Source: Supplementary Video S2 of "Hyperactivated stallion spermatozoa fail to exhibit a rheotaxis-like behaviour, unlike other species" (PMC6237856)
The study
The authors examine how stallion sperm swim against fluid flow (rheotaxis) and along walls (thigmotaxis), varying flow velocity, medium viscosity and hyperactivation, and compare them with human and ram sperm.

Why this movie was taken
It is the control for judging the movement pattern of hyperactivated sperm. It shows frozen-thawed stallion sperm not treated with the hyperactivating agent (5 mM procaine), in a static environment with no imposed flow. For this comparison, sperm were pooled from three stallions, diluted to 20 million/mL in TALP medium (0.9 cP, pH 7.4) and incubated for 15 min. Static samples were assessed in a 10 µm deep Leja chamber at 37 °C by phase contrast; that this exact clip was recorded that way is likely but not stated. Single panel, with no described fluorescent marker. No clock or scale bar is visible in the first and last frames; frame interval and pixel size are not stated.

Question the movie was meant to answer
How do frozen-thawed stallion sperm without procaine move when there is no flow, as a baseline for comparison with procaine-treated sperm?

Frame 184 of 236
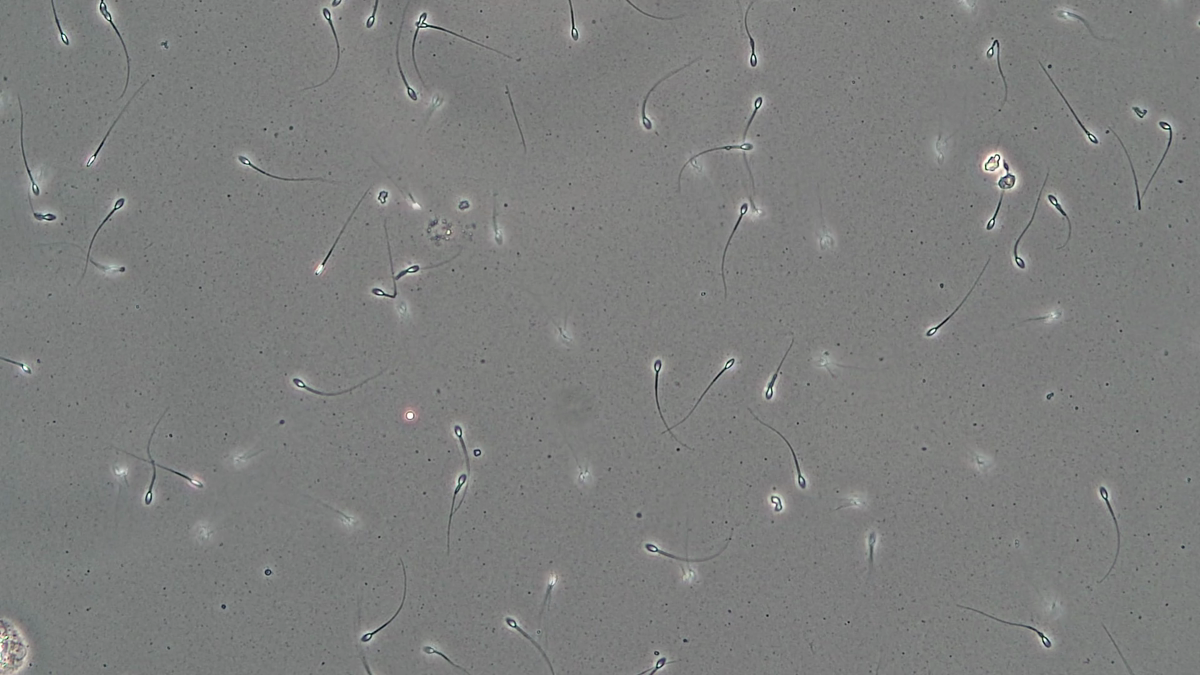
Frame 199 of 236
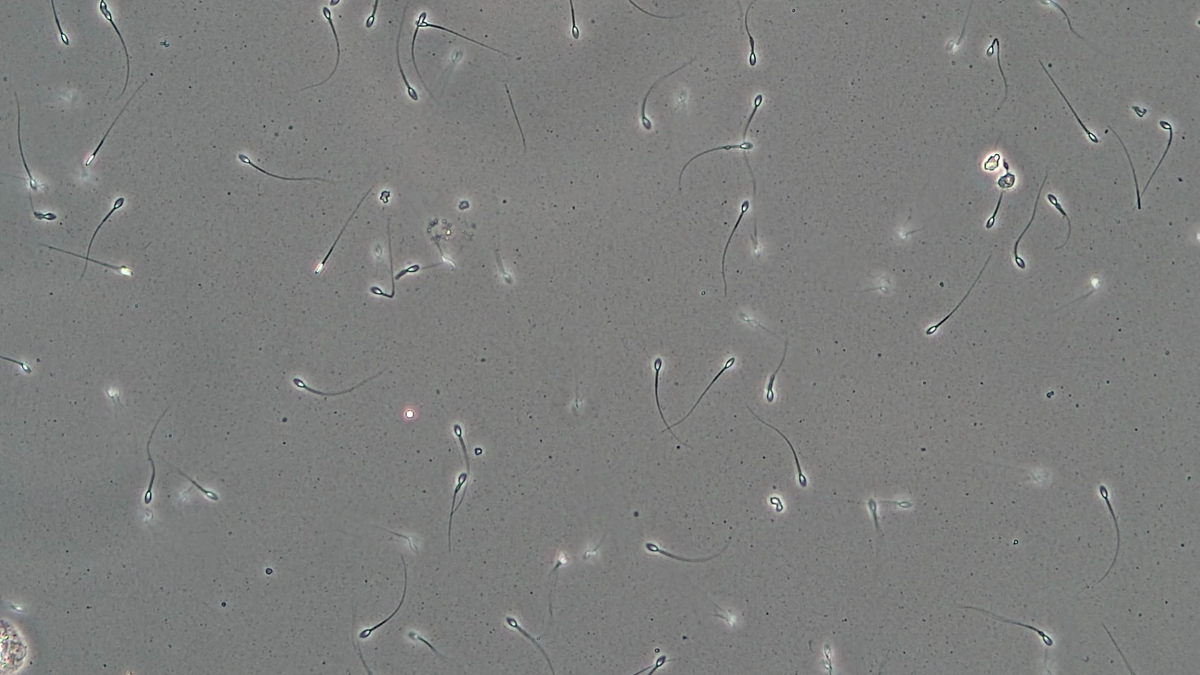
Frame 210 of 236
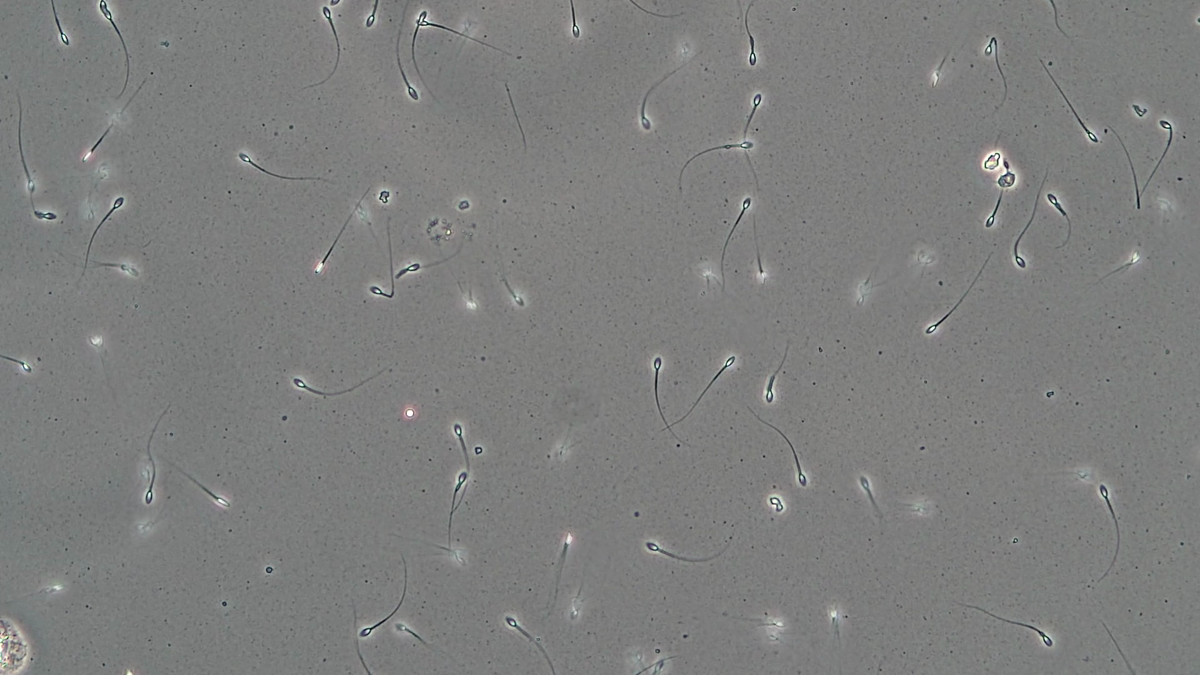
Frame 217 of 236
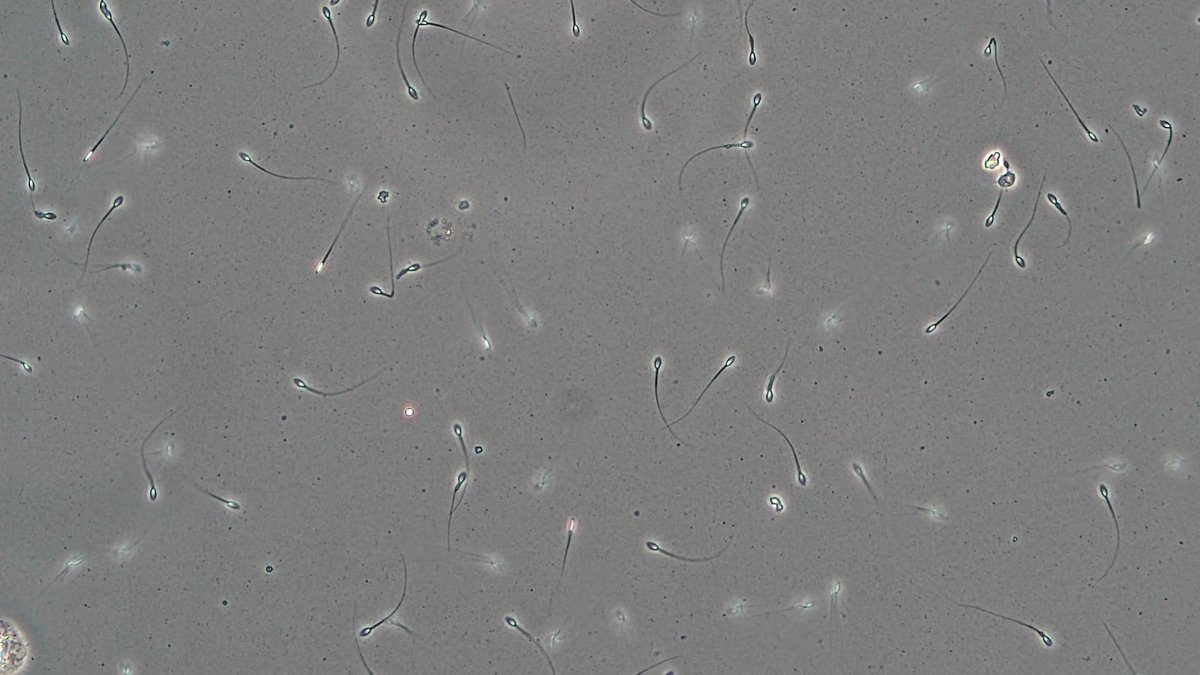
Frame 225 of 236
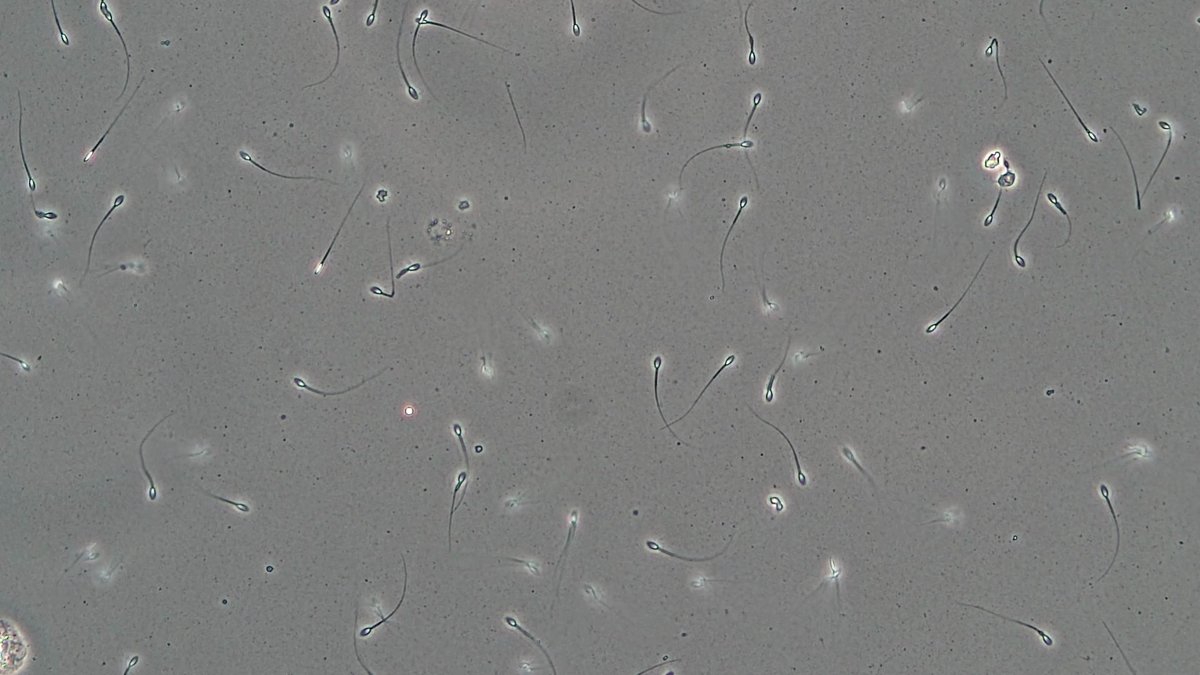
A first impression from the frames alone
Apparent pauses coincide with a compact bright head and straight tail, so slow cells may be turned edge-on and beating perpendicular to the glass. Seen: whenever the flagellum becomes a thin straight line, the head also becomes narrow and very bright (left creeper near 195-199; rising cell at 209-210 and 217-222; descending cell at 209-215, 222 and 229-231). When the tail blurs, the head is broader or fainter. The rising cell still advances during its thin-tailed state. Established: stallion sperm heads are flattened and look different face-on and edge-on under phase contrast. Inference: halted dynein alone need not change the look of the head, whereas rolling by a quarter turn changes head and tail together. The beat may then be hidden in depth, so some pauses in the notes may be lingering roll angles of weakly rolling cells, possibly slowed by nearby walls.

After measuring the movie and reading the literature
Some apparent sperm pauses may be edge-on cells
In three slow stallion sperm a bright narrow-looking head went with a darker, sharper tail, which fits the known turning of a flat head onto its edge, but two non-swimming sperm looked the same, so the look does not show that the tail is still beating.

The first reader saw that slow sperm with a thin straight tail also have a compact bright head, and proposed cells turned on edge with the beat hidden in depth. The test this needs, fast imaging in depth, cannot be run on this movie. The indirect test came out against it: thin-state tails are as sharp along their length as those of inert cells.

The pairing is partly real. In 3 of 3 named cells the head brightens as the bright patch narrows and the proximal tail darkens (views). But a fourth swimmer shows the opposite head-width trend, a quieter tail angle goes with brightness in only 1 of 3, and brightness tracks speed significantly in 0 of 3. My tail-spread score did not support the claim and pointed the other way in the riser. The creeper's bright head is a broad double patch, not a narrow one. In the fresh-sperm movie, 1 of 2 followed cells fits and the other keeps a bright head over a bent tail.

The file is frame-blended on a five-frame cycle. Some doubled tails and dim heads are mixtures of two moments, which limits most of the descender's short events.

Rolling is the likeliest reason for the linked look in these three cells. It is inferred, not measured. Regular flashing, about every seven frames, appears in 1 of 4 swimmers.

Whether the tail still beats differs by cell. The riser advances at 217-224 with a straight tail (1.24 px/frame by centroid, about 0.7 by head front), more slowly than its 2 px/frame before and after. Motion at this size needs thrust, so a hidden beat is possible, at about even odds. The creeper advances at 189-197 but is still at 197-204 with the same bright head, and equally slow later with a dim one. A real stall is likelier there, perhaps helped by the stuck sperm and the particle it meets.

The inert cells are the key control. Both have the bright narrow head and thin straight tail, and their heads change look while the tail stays thin. This meets the first reader's refuting condition that head look can change independently of the tail. The look reports orientation at best, not beating.

The source paper text, Figs 5 and 6 and the supplement contain nothing on this. The nearest paper opened already describes a bright head with a linear flagellum during rolls in mouse sperm, and bull rolling is read from head light under phase contrast. What is left is a small, untested caution from two cells: some apparent pauses may be lingering edge-on swimmers.

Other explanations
1. A still or weak tail on a cell lying on edge (creeper at 197-204 about 60%; riser at 220-223 about 35%). For: 2 of 2 inert cells followed have bright narrow heads and straight thin tails; inert cell B's head width varied from about 4.5 to 1.5 px with its tail spread unchanged at 0.6-0.7; thin-state tails are as sharp as inert ones. Against: the riser advances while inert cell B's head front stays within about 1 px. The inert cells do turn slowly in the plane (tail angle about 6 and 12 degrees in all).

2. Coasting or advection: about 5%. Motion at this size stops with thrust (established); a neighbour's flow was not excluded.

3. Frame blending: real. About 15% as the main cause of the short events, which includes most of the descender's; it cannot make states of 8-16 frames.

4. Focus or head tilt: about 30% as a contributor to dim, broad heads (creeper from 206); not tested.

5. Contact: the creeper crosses a stuck sperm's tail and reaches a dark particle near 182-186. About 50% for its slowing; contact not measured, and it was already slow at 170-175.

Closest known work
Nearest, PMC4354980 (opened), mouse: heads brighten and the flagellum looks linear when the head plane stands perpendicular to the chamber and the wave turns into depth; abortive rolls brighten the head and fall back. Same: the pairing and its explanation. Differs: mouse, high-speed imaging, brief transitions. Left as new: at most that the state can last 8-16 frames in two slow stallion cells.
PMC8387022 (opened), bull: rolling read from head light intensity under phase contrast; rolling is rapid and discontinuous. Same: optical readout, flat head. Differs: no thin tail linked to apparent pauses in the passages read.
PMC6023239 (abstract only), mouse holography: depth excursions nearly as large as the in-plane envelope.
PMC10729817 (abstract only), human head rotation in four dimensions.

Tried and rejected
Tail-spread score: too few valid frames; opposite sign in the riser; reported but not relied on. Ridge tracing of the distal tail fails in blurred frames (negative contrasts), so only thin-tail frames are compared. The 'right' cell gave 3 usable tail-spread frames. Tail-end estimates on the kymograph were contaminated by specks; only head edges are used. Creeper speed by centroid (0.61 px/frame at 196-203) is inflated by the changing head look; the front shows no advance at 197-204. Short speed spikes in inert cells come with jumps in the registration shifts and were not used.

